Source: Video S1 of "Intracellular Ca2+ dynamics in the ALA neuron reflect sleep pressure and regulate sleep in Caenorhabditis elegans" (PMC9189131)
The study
The authors image calcium in head neurons of worms during lethargus, the sleep-like period before a molt in which sleep bouts (no locomotor activity for more than 6 s) alternate with motion bouts. They also use mutants and optogenetics to test the role of the interneuron ALA.

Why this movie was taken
It is the representative recording of two identified neurons, ALA (dorsal ganglion) and RIS (posterior part of the ventral ganglion), in a worm held in a thin microfluidic channel. The strain is most likely AML70, with nuclear GCaMP6s and nuclear tagRFP under the rab-3 promoter. Top panel: GCaMP6s, brighter when calcium rises. Bottom panel: RFP, the reference used to form a ratio. Circles and lines in the opening frame mark ALA and RIS in both panels. Text above the panels names the bout type. Single-plane confocal imaging; clock at top right, apparently hours;minutes;seconds;frames, running to about 2 min 12 s. Scale bar 10 µm.

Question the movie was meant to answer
How does the GCaMP6s signal in ALA and in RIS behave during sleep bouts and motion bouts?

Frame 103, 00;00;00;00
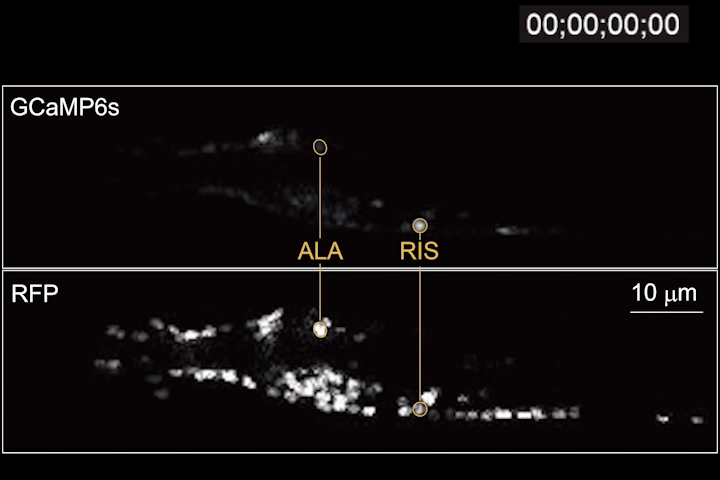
This worm is in lethargus, the sleep-like period before a molt, and the movie follows calcium in two of its head interneurons as quiet and moving bouts alternate. From other work, RIS is a GABAergic and peptidergic neuron that becomes active at sleep onset and promotes quiescence, largely by releasing FLP-11 peptides. ALA is best known from stress-induced sleep, where EGF signaling makes it release sleep-promoting peptides such as FLP-13. Its activity in developmental sleep is less settled, and that is what this recording probes.

The RFP panel maps the neuronal nuclei: the dorsal ganglion with ALA, the crowded ventral ganglion with RIS near its posterior end, and a row of nuclei continuing back along the ventral side. Nuclear GCaMP6s follows calcium entering the nucleus, so it probably reports activity with some smoothing.

At this moment RIS appears to have high calcium, because its GCaMP6s is bright although its RFP is modest. ALA shows the opposite, with strong RFP but almost no GCaMP6s, so its calcium is probably low rather than its nucleus being out of focus. Most ventral ganglion neurons are also dim, while a few other cells are bright. The pattern would fit sleep, but no bout is named yet and one frame cannot show immobility.

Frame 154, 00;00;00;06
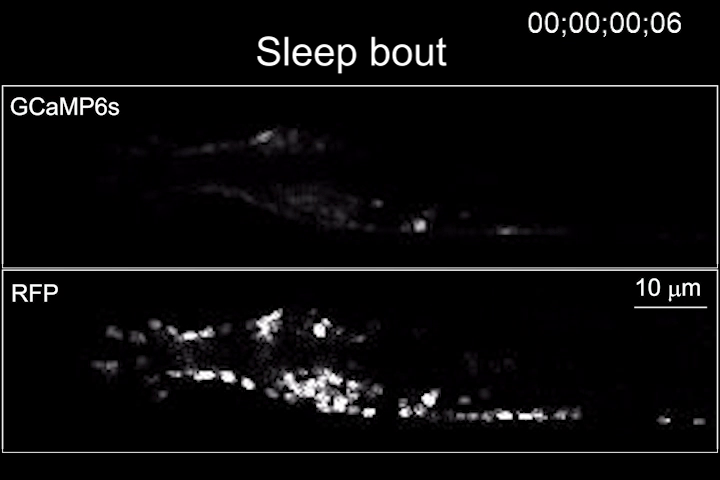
The worm is now scored as being in a sleep bout, which ties the opening pattern to quiescence: RIS holds high calcium while ALA stays low. RIS is still the brightest GCaMP6s nucleus in the head, and the RFP nuclei have kept their positions, as expected if the head is still. Only a fraction of a second has passed, however, so immobility rests on the authors' scoring.

With the circle gone, ALA shows a faint GCaMP6s signal beside its strong RFP. That fits low calcium better than a missing reporter, and the slight difference from the opening frame is too small to call a rise. Most ventral ganglion neurons also remain dim. RIS is probably releasing inhibitory signals that help keep other neurons quiet, as known from other work, but this frame shows only that the two states coincide. GCaMP6s decays slowly, so little change would be expected this soon.

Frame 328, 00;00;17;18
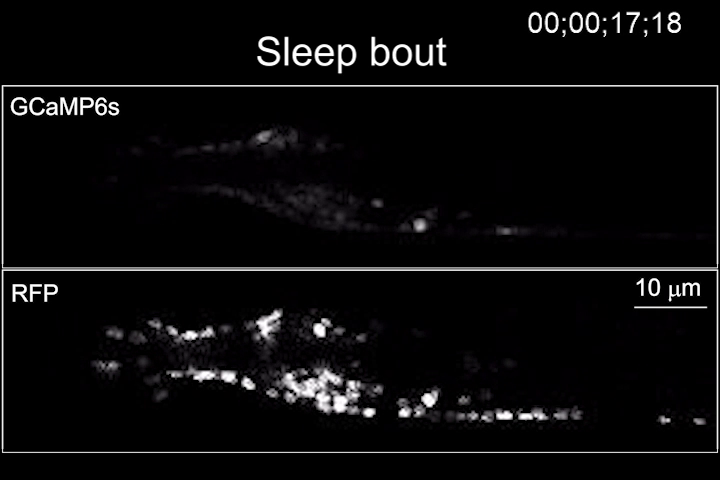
The worm stays asleep for these 17 seconds. The RFP nuclei hold the same positions to within about 0.1 µm, well past the 6-second criterion, so the movie itself now supports the head immobility that earlier rested on the authors' scoring.

RIS remains the brightest GCaMP6s nucleus and keeps nearly the same level throughout, with only flicker around it, while its RFP holds steady. Its calcium is therefore a plateau well into the bout, neither a brief flash nor a visible decline.

ALA stays near baseline with no visible transient, so this quiescence continues without a detectable rise in ALA calcium. Most ventral ganglion neurons also remain dim, but not all are silent: a neuron at the ganglion's upper rear edge, already visible, gains GCaMP6s from about 14 s with no matching RFP rise. Sustained RIS output, probably inhibitory peptides and transmitter, could be holding this quiet state, though the frames show only the association.

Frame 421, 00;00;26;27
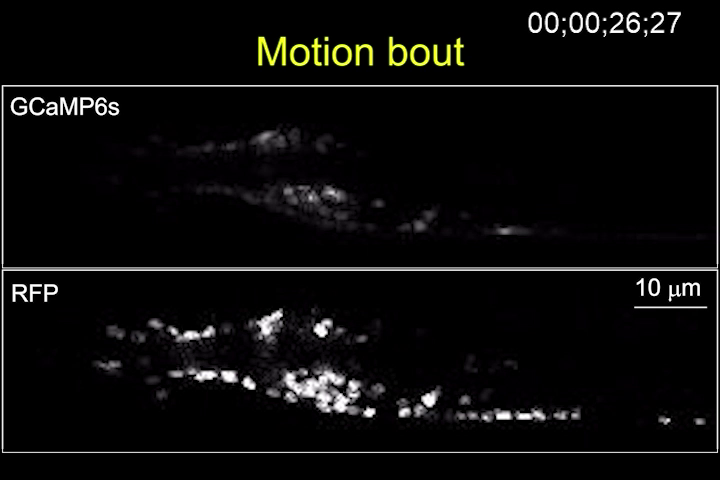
The worm passes from sleep into a motion bout, and its neurons change ahead of the label. RIS calcium starts to fall at about 19 s and has lost roughly 40% by 26 s. A cluster of upper ventral ganglion neurons begins to brighten within a second or two, at about 20 to 21 s, and climbs several-fold. The motion label appears at about 24.5 s, yet the head stays still until the nose just begins to shift at 26.9 s. By 26 s the ventral cluster is brighter than RIS.

Falling RIS output probably releases other circuits from inhibition, though the two changes start so close together that a shared arousal signal could drive both. The neuron at the ganglion's upper rear edge behaves more like RIS: it stops rising at about 21 s and then dims. Because the RFP nuclei hardly shift and some neurons dim while neighbours brighten, neither focus drift nor general bleaching explains the pattern.

ALA itself is still at its sleep level. What becomes more distinct beside it from about 25 s is a separate nucleus just behind and dorsal to it, so ALA clearly lags behind the ventral neurons.

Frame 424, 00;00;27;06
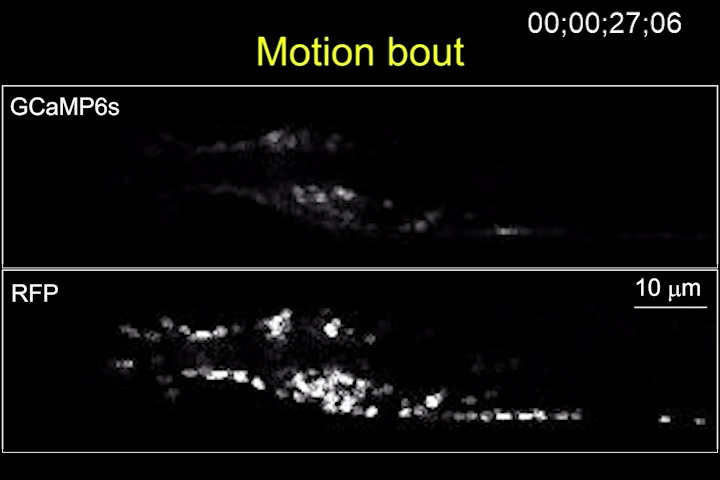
The worm's head is now visibly moving, which gives the motion score direct support. Over about a third of a second on the clock, the RFP nuclei nearest the nose shift tailward by roughly 2 µm. The dorsal and ventral ganglia move somewhat less, and the nuclei farther back along the ventral side stay put. This graded shift means the head is shortening rather than the whole animal sliding. Body-wall muscles on both sides of the head are probably contracting together, perhaps as the start of a retraction or reversal, though muscle is not labelled.

The ventral ganglion neurons that brightened earlier stay bright as they move, so their calcium rise preceded this visible displacement. They may help drive the movement, but sensory feedback could sustain their activity once it starts.

RIS stays low, consistent with its sleep-promoting output being withdrawn. ALA moves with the dorsal ganglion and is still close to its sleep level in GCaMP6s, so the retraction starts without a preceding ALA rise.

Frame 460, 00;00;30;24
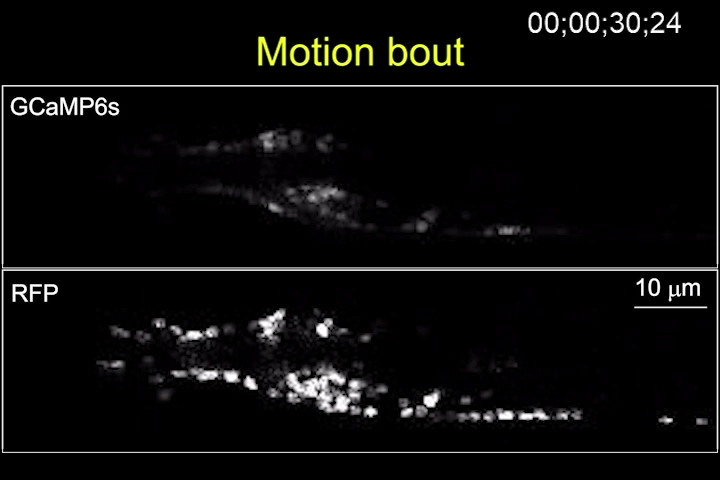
The worm's head re-extends, reversing the shortening seen earlier. The retraction gains only about another 0.6 µm, the head holds its shortened posture for a little over two seconds, and between roughly 30.2 and 30.8 s the nuclei near the nose move noseward by about 1.7 µm, those around ALA by about 1.3 µm and the rear of the ventral ganglion by 0.7 µm, while those farther back stay almost fixed. Head muscles probably relax and let the elastic cuticle and internal pressure restore length, so the motion bout begins as intermittent twitches rather than steady locomotion.

ALA calcium now begins to rise. Its GCaMP6s climbs gradually from about 28 s to about one and a half times its sleep level, and the nucleus just behind it brightens too, while ALA's RFP stays strong. The rise follows the onset of movement, so ALA may be responding to the movement or to a wake state; ALA is known to respond to strong mechanical stimuli with prolonged calcium rises [PMC3878553].

Other activity redistributes. A neuron at the front edge of the ventral ganglion brightens from about 28.3 s, a second or so after the retraction began, and is at its brightest as the head extends, without a matching RFP rise. The cluster that brightened at bout onset dims somewhat. RIS stays low, and the upper rear-edge neuron that was bright in sleep fades.

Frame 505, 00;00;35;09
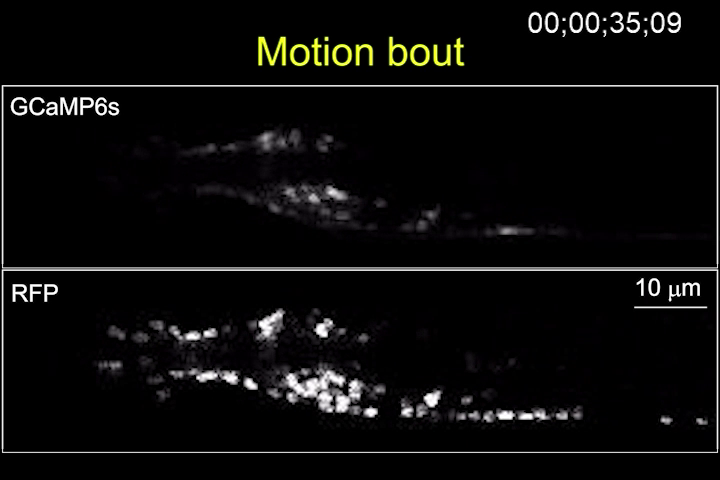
The worm pauses within its motion bout while activity shifts from one set of head neurons to another. The re-extension finishes by about 31.2 s, and the RFP nuclei then hold almost the same positions for about 4 s. This pause is shorter than the 6-second criterion, so stillness here does not amount to a sleep bout, and it supports the view of intermittent movement.

The neuron at the front edge of the ventral ganglion loses its GCaMP6s signal gradually from about 31 s, consistent with a transient calcium rise around the head extension. The upper ventral neurons dip to a minimum at about 31.4 s and then brighten steadily through the pause. Their RFP neighbours stay in place, so a focus change is unlikely. This stillness therefore differs from the earlier sleep: some ventral neurons remain active, and RIS shows no recovery. Low RIS output probably leaves these circuits able to fire without immediately driving muscle.

ALA keeps its raised calcium through the pause, at roughly 1.7 times its sleep level, without falling back. Its activity therefore outlasts the individual movement and looks tied to the waking state more than to each twitch, although slow GCaMP6s decay contributes.

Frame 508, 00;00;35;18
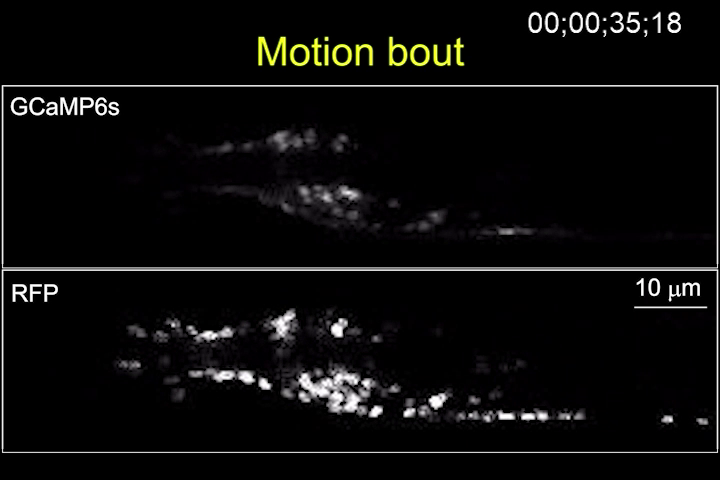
The worm ends its pause with a second head retraction. Within about 0.3 s, the RFP nuclei nearest the nose move tailward by nearly 3 µm and those of the dorsal ganglion and most of the ventral ganglion by about 2 µm. The rear edge of the ventral ganglion moves about 1 µm, RIS about 0.6 µm, and the nuclei farther back barely move. As in the first retraction, the head shortens against a nearly fixed body, so its body-wall muscles are probably contracting together.

The upper ventral neurons, which had been brightening for about 4 s, were active before this contraction, as the cluster was before the first. They may help prepare or trigger it, although two coincidences cannot show cause. They show no further rise now; slight softening may be motion blur, and GCaMP6s is slow.

RIS stays low, as expected if its quieting output remains withdrawn. ALA travels with the dorsal ganglion and keeps its raised GCaMP6s, with no extra jump at the contraction, so ALA calcium does not report single retractions on this time scale.

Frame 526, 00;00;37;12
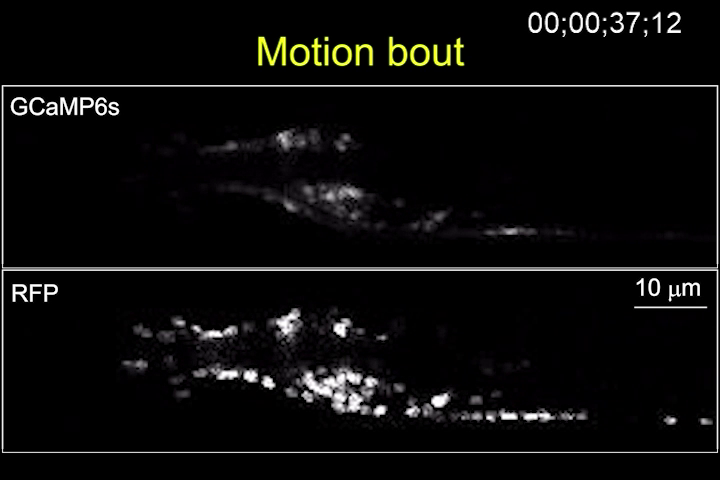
The worm completes its second retraction and then holds the shortened posture. The nose nuclei go about another 0.5 µm tailward by 35.9 s and then stay put for over a second, so head muscles probably keep their tone. At the very end of the interval the nuclei behind the head also start to shift tailward, by about 0.3 µm, so the body now begins to slip backward as a whole.

The upper ventral ganglion neurons begin to fade after the contraction, but unevenly: the most forward of them dims first while the brightest ones are still near their peak. A neuron at the ganglion's front edge brightens in GCaMP6s from about 36 s, again within about a second of the retraction. By position it is the one that was active around the earlier re-extension, so the sequence of activity is repeating, though its identity is unknown.

RIS remains low. ALA calcium takes a second step upward, reaching about twice its level in the opening sleep frames, and the nucleus behind it brightens as well. ALA therefore rises in the course of the motion bout, slowly and cumulatively rather than as a sharp transient.

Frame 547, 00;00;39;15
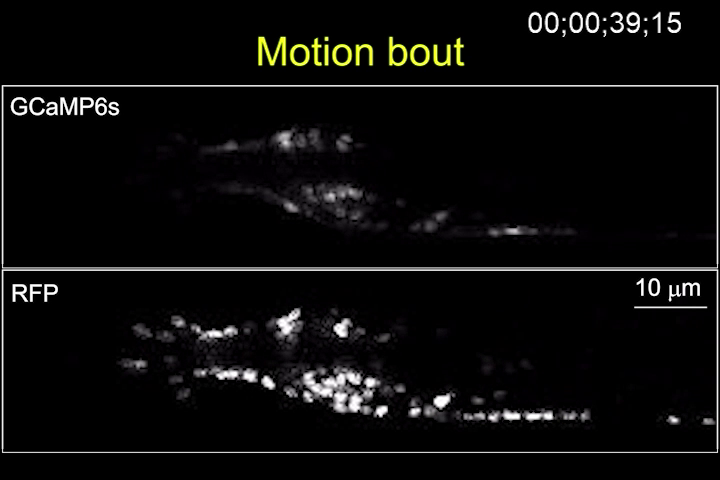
The worm slips slightly backward and then holds its second retraction while activity in the upper ventral ganglion winds down. By 38 s all nuclei from nose to ventral cord have shifted together by about 0.3 to 0.5 µm tailward, so the whole animal moves rather than the head shortening further. The head then creeps noseward by a similar amount while the rear nuclei keep their new place. Head muscles probably keep most of their tone. The hold has lasted about 3.5 s, too short to count as sleep.

GCaMP6s fades in the upper ventral neurons while their RFP stays strong, so the calcium that rose before the contraction is clearing, probably blurred by slow GCaMP6s decay. The neuron at the ganglion's front edge keeps brightening and peaks at about 39 s. No extension has followed yet, although last time one came within about 2 s of its brightening, so its rise does not set the moment of release tightly.

RIS stays low, with no sign of a return to sleep. ALA calcium climbs further, to well over twice its sleep level, while the worm holds still, which again argues that ALA follows the waking state rather than each displacement.

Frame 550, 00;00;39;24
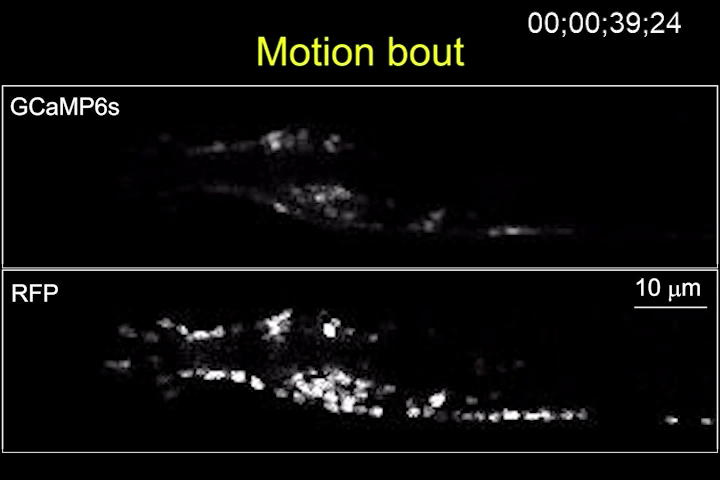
The worm releases its second retraction and its head re-extends. Within about 0.3 s, the RFP nuclei nearest the nose move noseward by just over 2 µm, those of the dorsal ganglion by about 1.6 µm, and the rear edge of the ventral ganglion by just under 1 µm, while the rearmost nuclei barely shift. Head muscles held shortened for about 4 s probably relax, letting cuticle elasticity and internal pressure restore length, so the bout repeats its cycle of retraction, hold and release.

The front-edge neuron of the ventral ganglion was already active and stays bright as it travels forward. Its activity has now preceded and peaked near both re-extensions, with a longer lead this time, so it could permit release rather than trigger it. It also started about a second after each retraction, so it may simply follow the contraction.

The upper ventral neurons soften slightly, within what motion blur could produce. RIS stays low. ALA moves with the dorsal ganglion and stays clearly bright in GCaMP6s, beside its equally bright neighbour, with no step at the extension itself.

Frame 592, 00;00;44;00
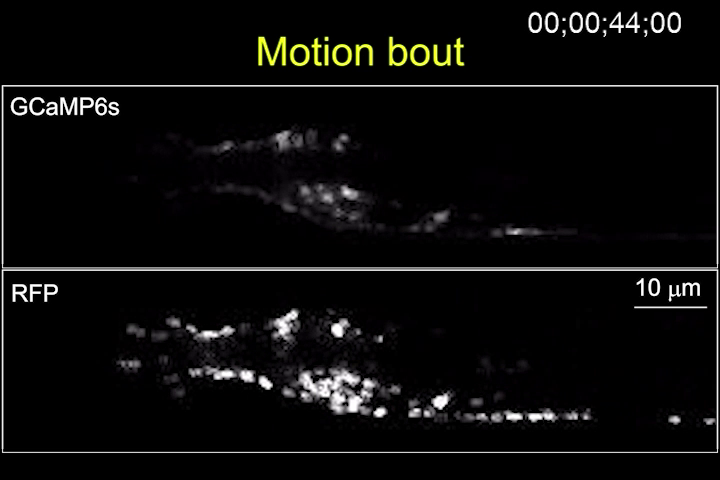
The worm begins a third head retraction after a pause of just over 3 s, and the neuronal sequence seen before the second one repeats. The RFP nuclei stay almost still from about 40.4 s until about 43.2 s. By 44 s the nose nuclei have moved tailward by nearly 2 µm, the dorsal ganglion by about 1.5 µm, and the rear nuclei by about 0.3 µm. Head muscles are probably contracting again, but with a slower start than the last time, when most of the shortening took 0.3 s.

During the pause, the front-edge neuron of the ventral ganglion gradually loses GCaMP6s signal, while the upper ventral neurons brighten from about 40.5 s and are bright as the retraction starts. Their RFP neighbours hold position, so this is probably a real calcium rise. A lead of about 3 s or more before each retraction so far strengthens the idea that these neurons belong to a preparatory circuit, though a shared rhythm could drive both.

RIS shows no recovery. The strong-RFP nucleus beside it, by position probably an AVK neuron, has brightened to more than twice its sleep level; AVK activity is linked to locomotion speed [PMC11532408]. ALA holds its raised calcium through the pause, near two and a half times its sleep level.

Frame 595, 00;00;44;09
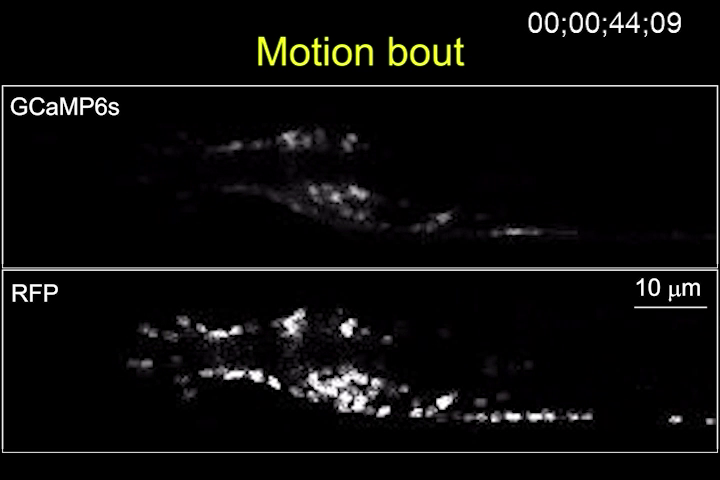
The worm's third head retraction continues at full speed. Within about 0.3 s, the RFP nuclei nearest the nose move another 1.3 to 1.8 µm tailward and those of the dorsal ganglion just over 1 µm. The rear edge of the ventral ganglion moves about 0.6 µm, and the rearmost nuclei hardly shift. Added to the earlier movement, the nose has travelled about 3.5 µm since the pause, so this contraction is at least as strong as the second even though it began more slowly. Head muscles are probably still shortening together against a nearly fixed body, as in the first two retractions.

The upper ventral ganglion neurons remain active as they travel tailward, near their brightest of the whole bout. Their calcium therefore rises before the contraction and peaks close to it.

RIS shows no recovery. ALA moves with the dorsal ganglion and keeps its raised GCaMP6s without a step, so a vigorous movement adds nothing sharp to a level that was already high.

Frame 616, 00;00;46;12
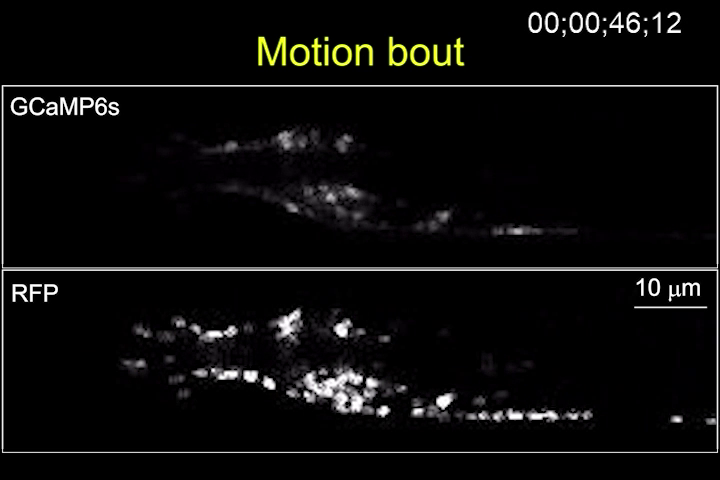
The worm finishes its third head retraction, holds it briefly and begins to re-extend. The RFP nuclei nearest the nose travel about 0.5 µm farther tailward by 44.6 s and then hold for about 1 s. From about 45.5 s they move noseward, by about 0.85 µm up to 46.1 s and another 0.4 µm by 46.4 s, while the dorsal ganglion advances about 0.9 µm and the rear nuclei barely move. Head muscles are probably relaxing, after a much shorter hold than the previous 4 s and at a more gradual pace.

Ventral ganglion activity changes hands during the hold. GCaMP6s fades gradually in the upper neurons, while the front-edge neuron brightens from about 45 s and stands out by 45.8 s, with no matching RFP rise. This time it leads the release by well under a second, against about 2 and 3.5 s before. Its lag after retraction has been steadier, about 1 s, so a response to the contraction or a fixed place in the motor sequence fits better than a trigger for release.

RIS shows no recovery. ALA stays at its raised level, with its neighbour about equally bright.

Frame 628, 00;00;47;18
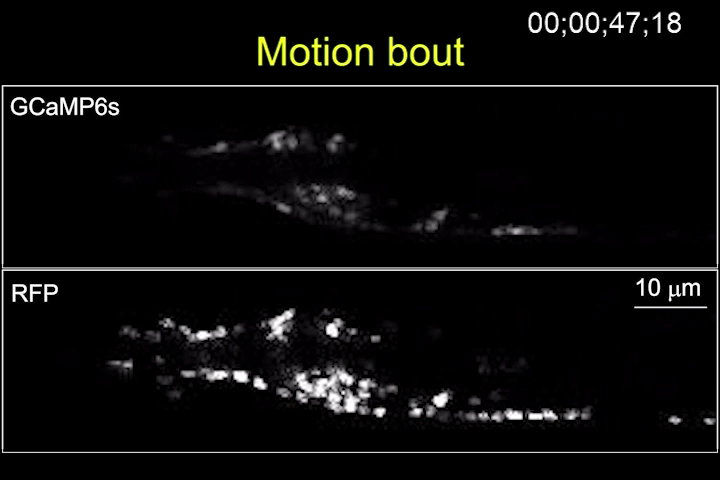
The worm completes most of its third re-extension, in two steps rather than one smooth release. After the first advance, the head almost stalls until about 47.0 s, then speeds up. Over the whole interval, the RFP nuclei nearest the nose move noseward by about 1.7 µm, with more than half of this in the last 0.3 s. The dorsal ganglion moves about 1.3 µm, the rear edge of the ventral ganglion about 0.7 µm, and the rearmost nuclei hardly at all. Head muscles probably relax partially, then more fully, returning the head close to its length before the retraction. The whole animal, however, ends about 1.4 µm farther back than where the bout began, so the retractions have pulled it slightly backward.

The front-edge neuron of the ventral ganglion stays active through both steps, peaking near 47 s. Its calcium does not mark the second step separately, which fits a permissive role or a slow response better than a precise trigger. The upper ventral neurons keep fading.

RIS brightens a little as the head extends. It regained a similar amount at the first re-extension, when its nucleus also returned to its resting place, so this is not yet a clear recovery. ALA stays at its raised plateau with no step at the extension.

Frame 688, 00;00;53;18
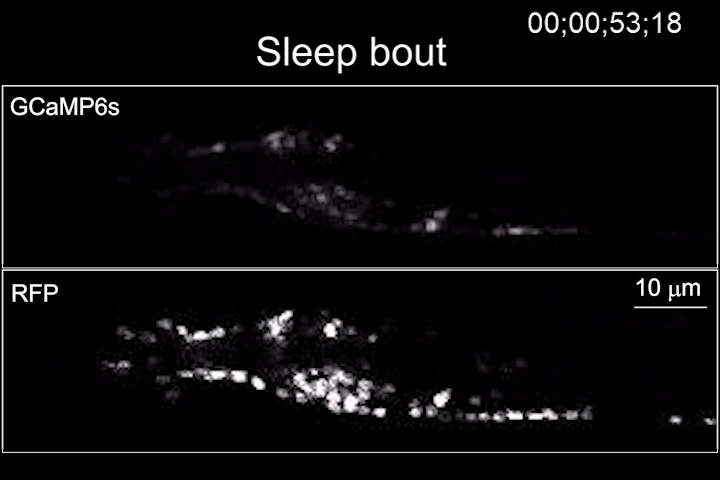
The worm passes back into sleep, and RIS calcium rises at the transition. RIS is the modest-RFP nucleus just behind the crowded ventral ganglion. Its GCaMP6s climbs steadily from about 48 s, roughly a second before the sleep label appears at about 49 s. It is clearly brighter by 50.6 s and the brightest nucleus in the head by 52 s. Its RFP rises far less, so calcium rather than focus explains the change.

The upper ventral neurons were already fading before RIS began to rise, and they then dim further along with the front-edge neuron. Rising RIS output probably deepens this quieting, but may not start it. The nose completes only about 0.5 µm of re-extension by 48.2 s and then stays still for more than 5 s; the sleep score evidently includes stillness still to come.

ALA does not switch off with movement. Its GCaMP6s stays near its motion-bout level, almost three times that of the first sleep bout, for the first seconds of sleep, while the nucleus just behind it already fades. ALA and RIS are therefore both high for a while, so RIS output does not promptly suppress ALA calcium, though slow GCaMP6s decay could hide some of a fall.

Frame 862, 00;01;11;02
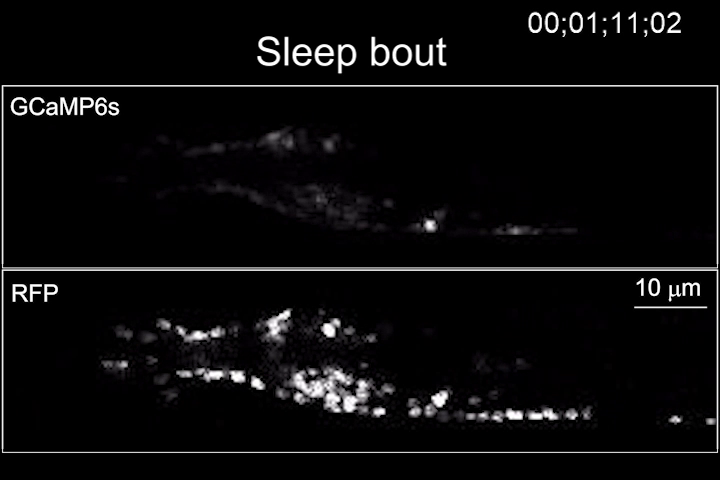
The worm stays asleep for these 17 seconds, and most of its head neurons settle while RIS calcium stays high. RIS GCaMP6s strengthens until about 62 s and then holds near that level, above its plateau in the first sleep bout. RIS is therefore active well beyond sleep onset, with no clear decline so far. The RFP nuclei drift by no more than about 0.25 µm, so the quiescence now rests on visible stillness.

Most ventral ganglion neurons fade gradually, losing the distinct spots left from the motion bout, and the strong-RFP nucleus beside RIS, probably AVK, dims as well. Sustained RIS output probably helps suppress these neurons, although slow clearance of calcium and GCaMP6s decay also fit.

ALA comes down much more slowly than its surroundings. The nucleus just behind it loses most of its GCaMP6s, leaving ALA standing alone, yet ALA falls only by about an eighth and remains more than twice as bright as in the first sleep bout. This separates ALA's own signal from its neighbour's and shows that its calcium, raised during motion, persists long after movement stops. RFP changes little, so focus loss is an unlikely cause of the decline.

